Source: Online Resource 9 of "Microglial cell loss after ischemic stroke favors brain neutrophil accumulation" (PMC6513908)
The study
The authors block an artery in the mouse brain to model stroke and examine how microglia, the brain's resident immune cells, and neutrophils, white cells recruited from the blood, relate to each other. They also put the two cell types together in culture.

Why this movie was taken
It is an example of the manual cell tracking used in the culture experiments. Microglia from adult DsRed mice (red, fluorescent protein under the actin promoter) were grown for 7 days. Mouse bone marrow neutrophils, stained with the dye CMFDA (green), were then added. Single field, live confocal imaging, 63x objective, 37 °C. Coloured numbers and lines are tracks drawn by hand (MTrackJ), one per tracked neutrophil; they are not fluorescence. Methods give one image every 4 min, 180–210 frames per sequence, and the caption gives 14 h; this file has about 83 frames, so the interval and span shown are uncertain. No clock or scale bar.

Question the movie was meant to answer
How does each neutrophil move over time, and what, if anything, happens between neutrophils and microglia?

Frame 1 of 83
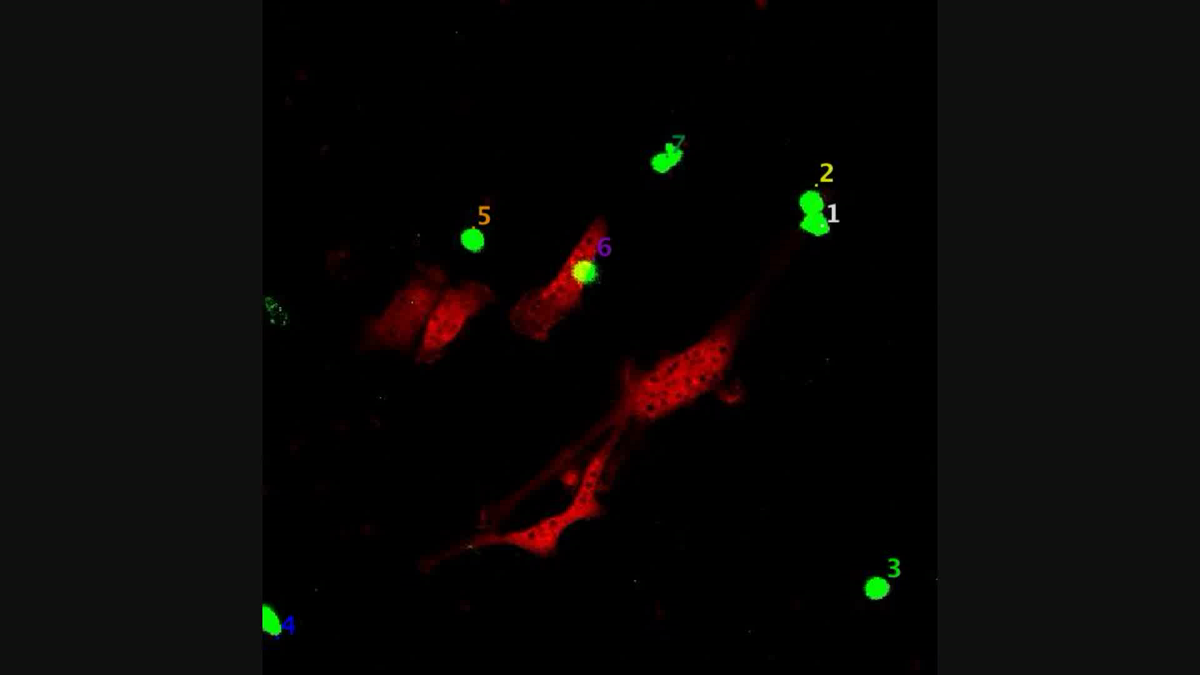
This culture brings together two innate immune cells that meet in the brain after a stroke. Microglia are resident phagocytes that probe their surroundings with actin-driven processes and clear dying cells. Neutrophils are short-lived and fast-crawling, and when they age or die they become targets for phagocytes. With no vessels or tissue here, the culture asks whether neutrophils merely wander past microglia or are contacted, captured and engulfed. CMFDA is trapped inside neutrophils by esterase cleavage and thiol binding, so it can mark a neutrophil even after a microglia takes it up.

The DsRed microglia are spread on the substrate. The largest is elongated with long, thin processes, and the small round areas lacking DsRed in its cytoplasm are probably vacuoles or other vesicles. Most of the seven tracked neutrophils are compact and round, as resting or not yet polarised cells would be; neutrophil 7 is irregular, so it may be polarising or be two touching cells. Neutrophils 1 and 2 touch each other at the end of the large microglia's faint process. The paper's 3D reconstruction of this same field (Online Resource 8) shows DsRed on both sides of the pair, so the process probably already runs beneath or beside them. Neutrophil 6 overlaps a shorter microglia, but one image cannot tell whether it lies on top, adheres or is already inside. Motility cannot be judged yet.

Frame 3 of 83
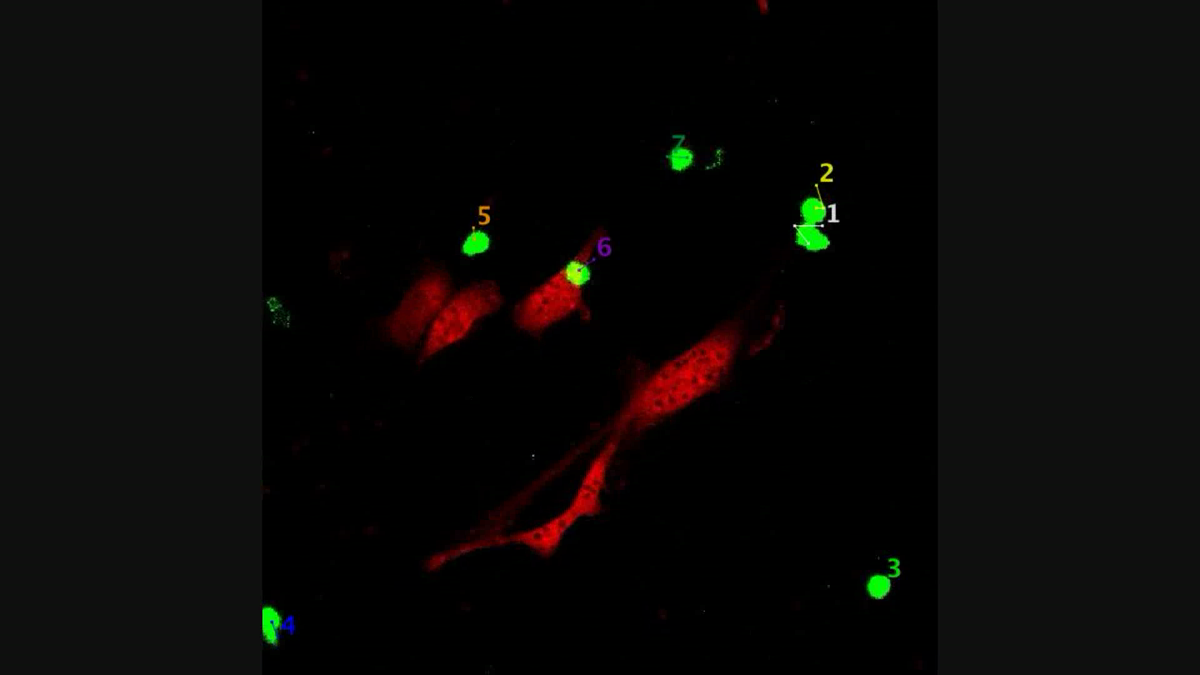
The microglia are actively remodelling their edges while most neutrophils barely travel. The large microglia swaps one ruffle on its flank for a thin, curved lamella beside the process that points toward neutrophils 1 and 2, the kind of fast turnover expected of actin-driven probing. That process is fainter in this plane, but the 3D reconstruction of the same moment still shows it reaching the pair, so it has thinned or left the focal plane without letting go.

Neutrophils 1 and 2 change shape and swivel around each other but stay close, so their zigzag tracks reflect local jostling more than directed migration. Neutrophil 7 has rounded into one compact body beside new CMFDA-positive specks, perhaps shed membrane or a fragmenting fine protrusion. Neutrophils 3 and 5 stay nearly in place.

Neutrophil 6 remains round and overlapping its microglia, shifting slightly toward the body as that cell shortens. Persistent association favours adhesion or uptake over chance passing, but cannot yet separate the two.

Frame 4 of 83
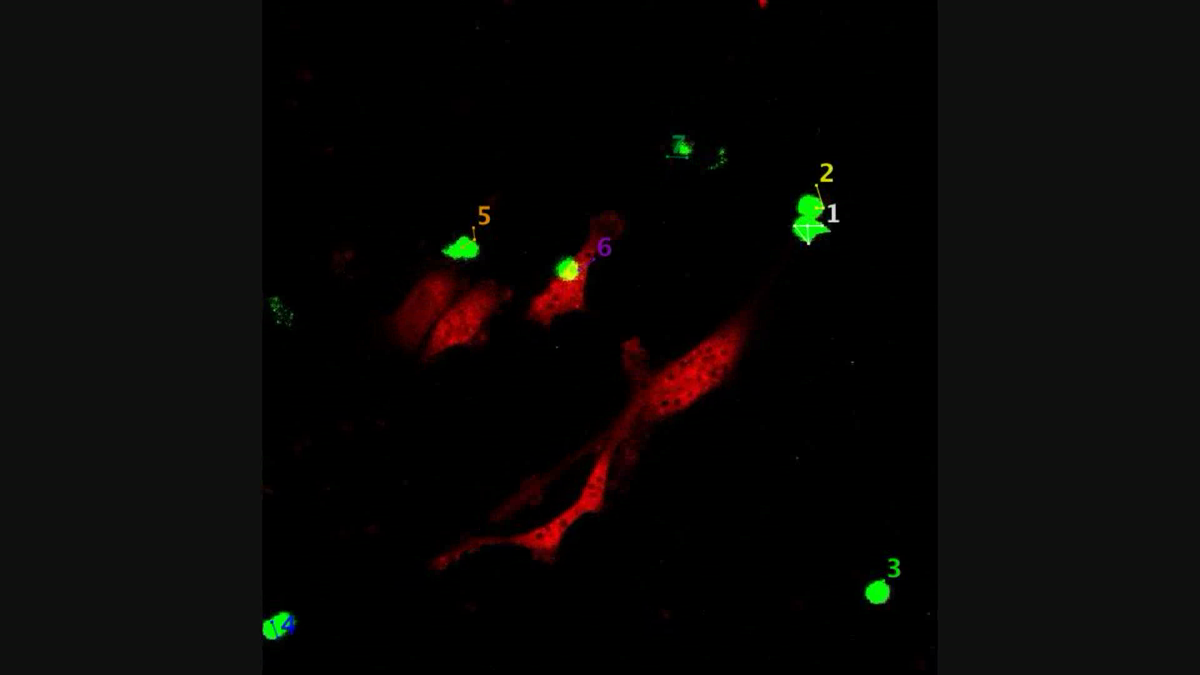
The microglia keep redirecting their probing: the large one loses the curved lamella beside its leading process and pushes a blunt protrusion from the opposite flank, consistent with local actin assembly replacing a retracted edge. Its faint, thin process is traceable again almost to neutrophil 1, so the earlier dimming was probably focus rather than loss. That fits the contact seen in depth, but no pulling or engulfment shows.

The microglia bearing neutrophil 6 extends a rounded tip and reshapes its body. Neutrophil 6 shifts across it, from partly overhanging one flank to partly overhanging the other. This relative sliding, with an uncovered rim, favours surface adhesion over complete uptake, though partial engulfment remains possible.

Neutrophil 5 elongates and moves slightly away from its track start, suggesting polarisation. Neutrophil 7's CMFDA signal shrinks and dims abruptly with no microglia beside it; it may have left the focal plane or leaked dye after membrane damage. Neutrophils 1 and 2 remain paired.

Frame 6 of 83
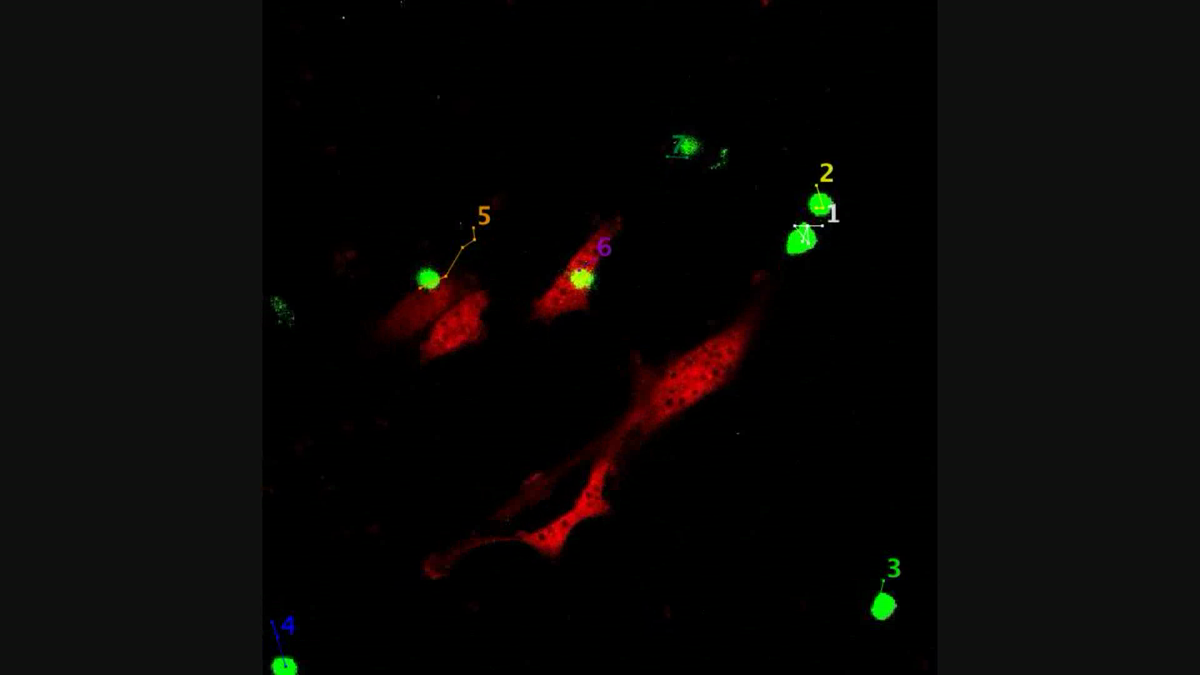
Neutrophil 5 has switched from polarised shape to actual crawling, and its path ends at a microglia. It leaves its starting area, travels to the upper edge of the dimmer cell in the neighbouring pair, and is already round when it gets there, then shifts along that edge. Rounding suggests its leading edge collapsed, perhaps on adhesion. One approach cannot show attraction, and no microglial process reached out to it first.

Neutrophil 4 also moves, stretching into a two-lobed shape and then compacting further along, as a crawling cell does when its rear catches up. Neutrophils 1 and 2 separate, so their contact was reversible. The large microglia's leading process now shows a small bulb short of neutrophil 1, and its flank protrusion shrinks.

Neutrophil 6 lies wholly within its microglia's outline, then reaches the opposite flank as that cell narrows. It remains bound, but surface or internal position is unresolved. Neutrophil 7 stays dim and granular in place, making dye loss from a damaged cell somewhat more likely, though defocus remains possible.

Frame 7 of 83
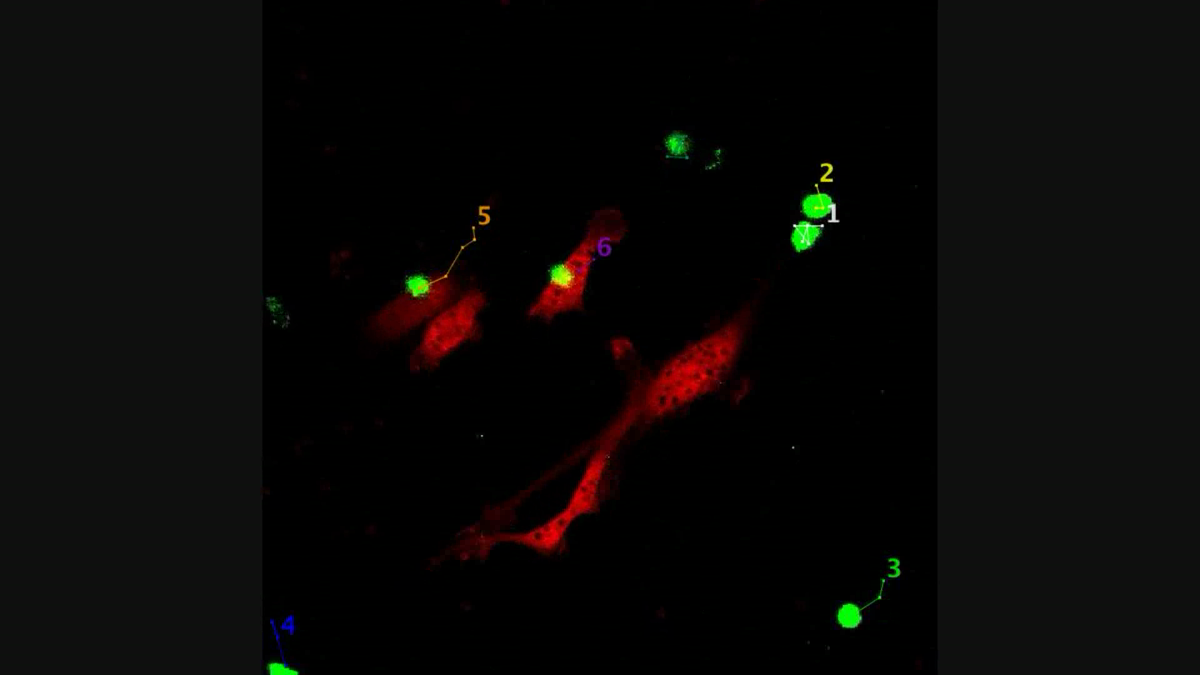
The microglia keep surveying by growing and withdrawing short-lived edges, and these new protrusions still aren't aimed at neutrophils. The large one regrows its flank protrusion, which now ends in a bulb, and puts out a small curved ruffle on the opposite side, while the bulb on the process facing neutrophil 1 fades. Actin assembly at several competing sites would explain this, with DsRed merely filling whichever protrusions form.

Neutrophil 6 moves from inside its microglia's outline to overhang the flank opposite the one it last reached, while that cell extends a rounded tip again. Crossing back and forth with an exposed rim further favours surface attachment, though a partly closed phagocytic cup isn't excluded.

Neutrophil 5 stays round and slides a short way along its microglia's edge, so contact has slowed it without stopping it. Neutrophil 3, nearly stationary until now, travels more than its own diameter without microglial contact, so its movement is independent. Neutrophils 1 and 2 remain close, and 7 persists in place, dim and granular.

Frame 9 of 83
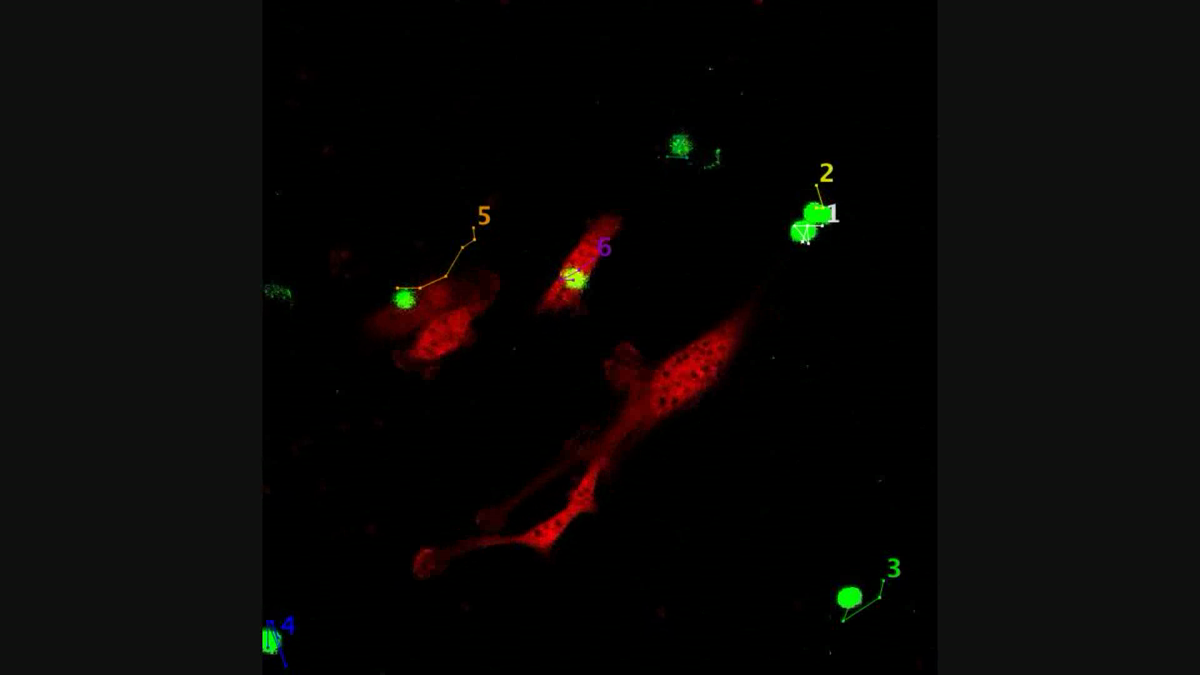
Neutrophil 5 is now being held by its microglia rather than passing along it. It pushes out a small lobe away from the microglia, then retracts it, rounds up and shifts inward so that it lies over the microglia's rim. It can evidently still assemble a protrusion but does not crawl off, which fits adhesion at the rear. The microglia meanwhile spreads a broad lamella at its opposite end, so nothing suggests a phagocytic cup closing around it.

Neutrophil 6 stays attached as its microglia enlarges its rounded tip and then withdraws it. It moves toward the cell's lower end and back, now within the outline, so the case for surface position is weaker and uptake remains open.

The large microglia's ragged far end resolves into two processes with bulbous tips, the lower one extending, while its flank protrusion broadens. None of these reaches a neutrophil.

Neutrophils 3 and 4 both double back without touching microglia, as undirected crawling would produce. Neutrophils 1 and 2 are in contact.

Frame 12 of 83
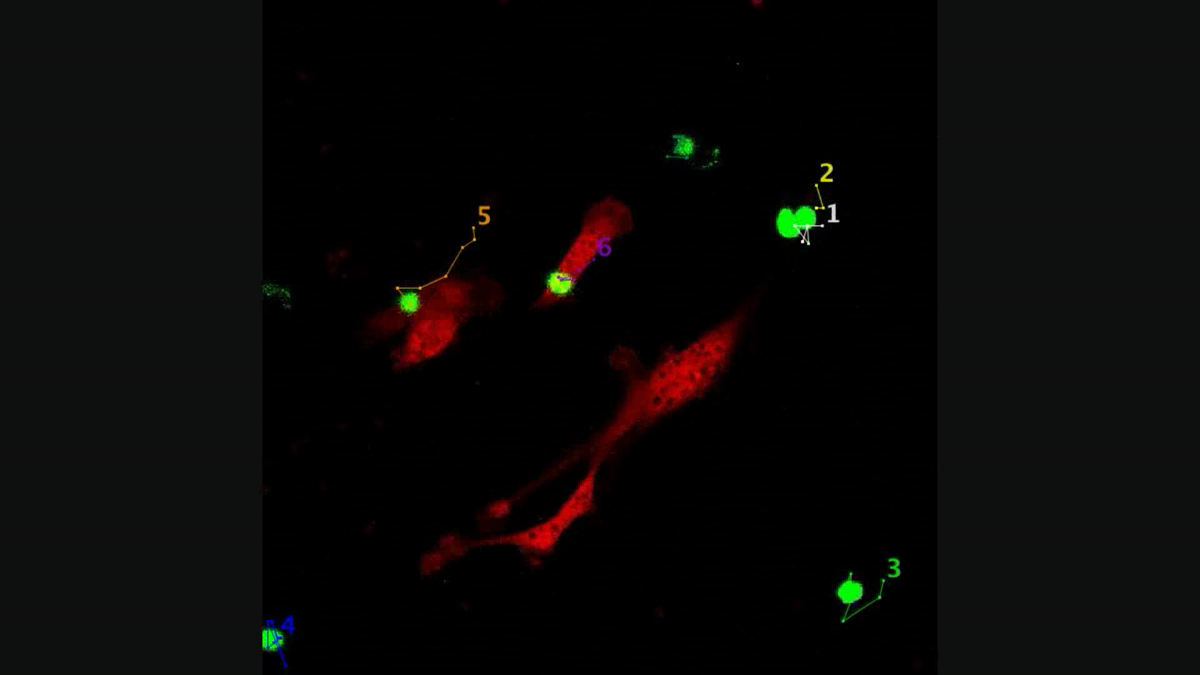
The microglia carrying neutrophil 6 is polarising, and its cargo ends up at the opposite end. As this cell spreads a broad, rounded lamella at its upper tip and keeps it, neutrophil 6 first shifts slightly toward that tip, then moves steadily to the tapered end and again overhangs the flank. Rearward actin flow dragging an adherent cell would explain this, but the neutrophil's own crawling is also possible. The renewed overhang brings back some support for surface attachment without excluding partial uptake.

Neutrophil 5 remains round and moves only slightly inward along its microglia's rim, consistent with continued holding. Neutrophils 1 and 2 stay in contact while one briefly elongates and rounds again, and the pair swivels; sharing the same microglial process may help keep them together, though they could simply adhere to each other.

The large microglia's curved ruffle appears and vanishes, while its flank protrusion shrinks to a spike and regrows a bulb. Its brighter, vacuole-bearing lower segment, which narrows sharply where it meets the upper cell, may be a second microglia rather than a process, as I had assumed.

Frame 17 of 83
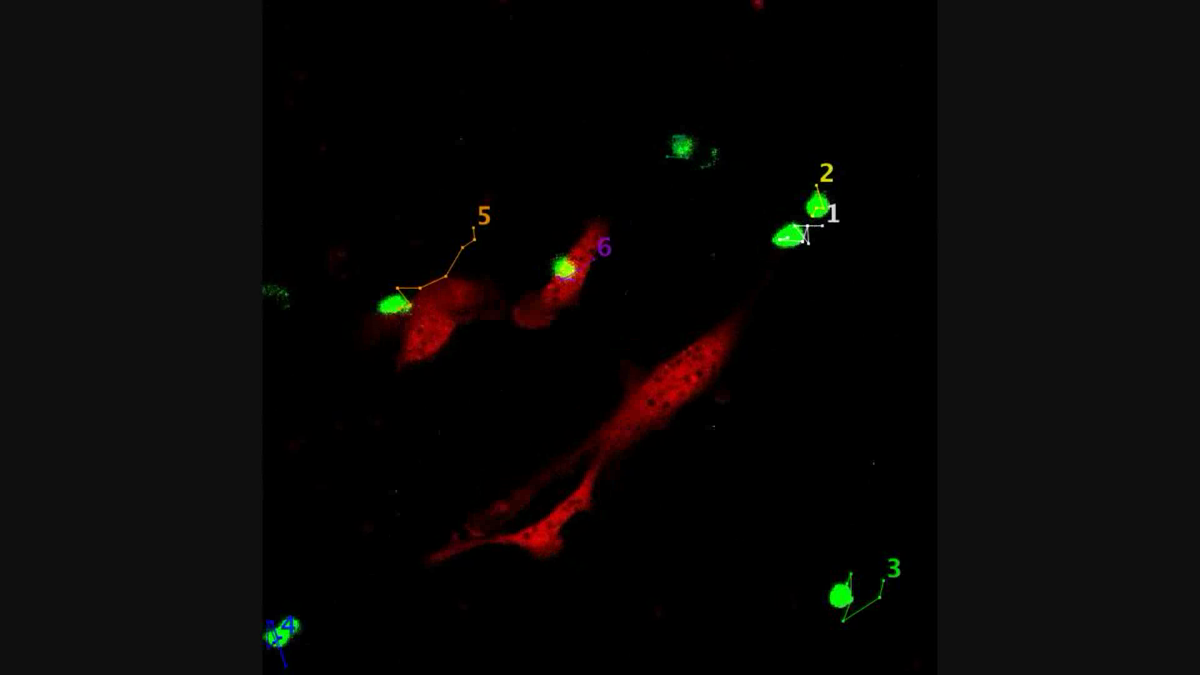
The microglia carrying neutrophil 6 reverses its polarity, so its earlier upper lamella was transient rather than a committed front. That lamella collapses first, leaving a spindle-shaped cell, and a new rounded lamella later opens at the opposite end. Neutrophil 6 has already moved from that end to mid-body before the new lamella appears, so rearward flow from it cannot have started the move; the neutrophil's own crawling or the cell's contraction are alternatives. It then slips about halfway outside the flank, the strongest evidence yet that it is attached to the surface rather than fully engulfed.

Neutrophil 5 shrinks and dims at its microglia's rim, then recovers its CMFDA signal and elongates outward. Recovery argues against digestion or dye loss; it probably moved partly out of focus, over or under the rim. It remains motile and possibly pulling against its attachment.

Neutrophils 1 and 2 separate again; no DsRed is resolved between them in this plane, although the large microglia's process is faintly traceable toward neutrophil 1. Neutrophil 7 stays dim, granular and immobile, favouring damage over brief defocus.

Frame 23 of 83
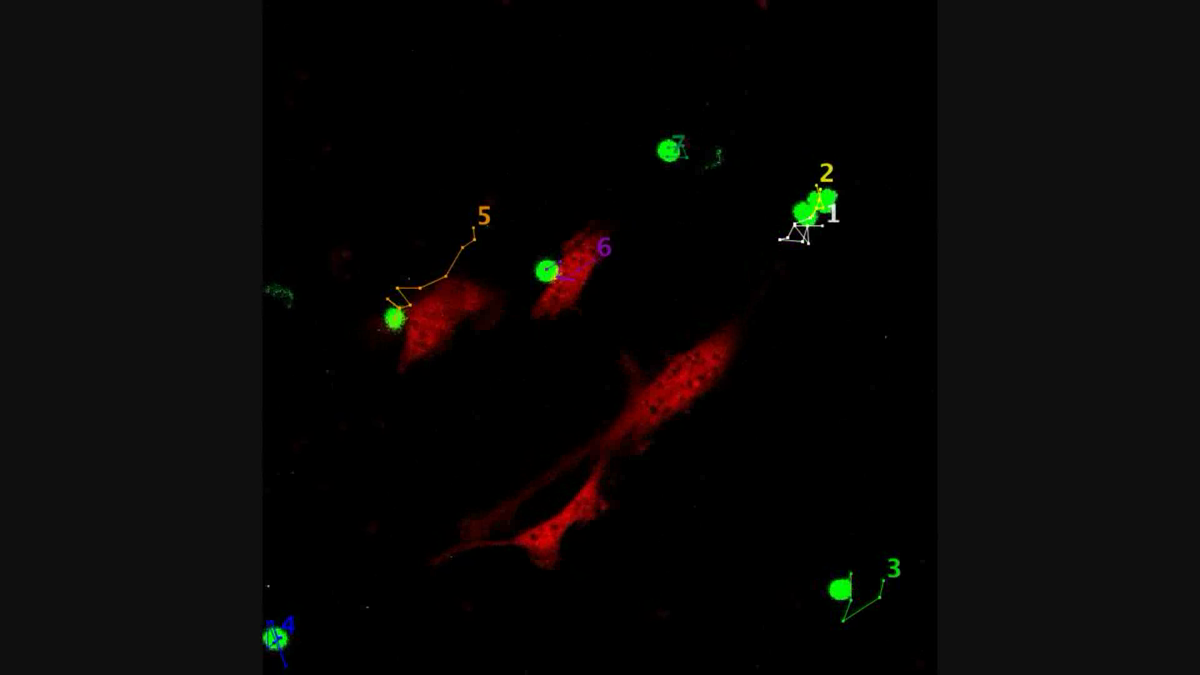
Neutrophil 6 is tethered to its microglia's outside, not engulfed. It slides from over the body to the flank until almost all of its outline is clear of the DsRed cell, stays in edge contact, moves partly back over it, and then out again. A sealed phagosome could not allow this. Adhesion at a small patch would, although a shallow, open cup remains possible. The microglia withdraws its lower lamella meanwhile, with no sign of membrane closing around the neutrophil.

Neutrophil 7 overturns my damage reading: its CMFDA signal brightens, dips and returns as the cell elongates, shifts away and rounds up. Leaked dye would not come back, so the cell was probably out of focus, and it can still move.

Neutrophil 5 rounds up and shuttles along its microglia's rim without leaving, consistent with continued holding. Neutrophils 1 and 2 regroup into a lobed cluster; a third cell may have joined. The large microglia's flank protrusion swells and shrinks again without reaching any neutrophil.

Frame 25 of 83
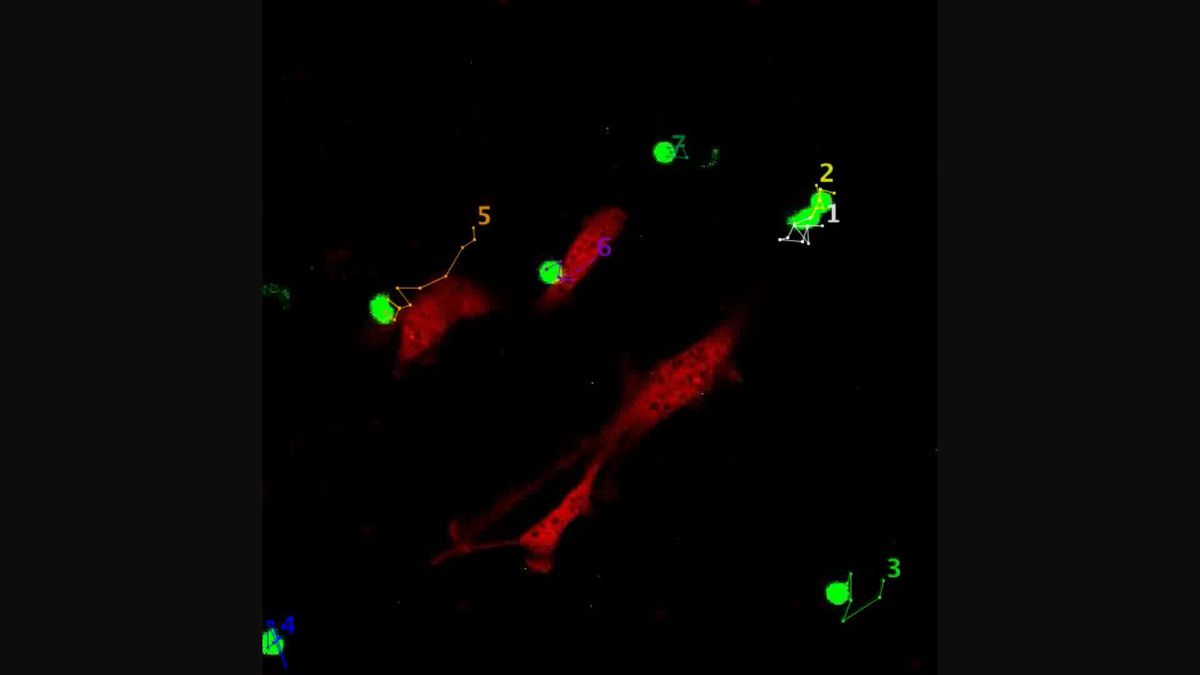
The microglia bearing neutrophil 6 swings its polarity back toward its upper end, and this time the body follows. A thin, rounded lamella opens there first. Then brighter, vacuole-bearing cytoplasm fills part of that space while the opposite end dims and tapers, as when actin-driven protrusion is followed by rear contraction. Neutrophil 6 hardly moves in the dish, so its contact shifts toward the microglia's tapering rear. It is not carried along as internal cargo would be, which supports external attachment; a loose, sliding bond or its own grip on the substrate could explain this.

Neutrophil 5 again shrinks and dims, then returns bright and slightly elongated, farther from the brighter rim. A second focus-like dip fits vertical movement, but faint DsRed beneath it means release is not established.

Neutrophils 1 and 2 change from lobed to an elongated body against a round one, making a third cell less certain. The large microglia swaps its flank protrusion for a small one on the opposite side, again reaching no neutrophil.

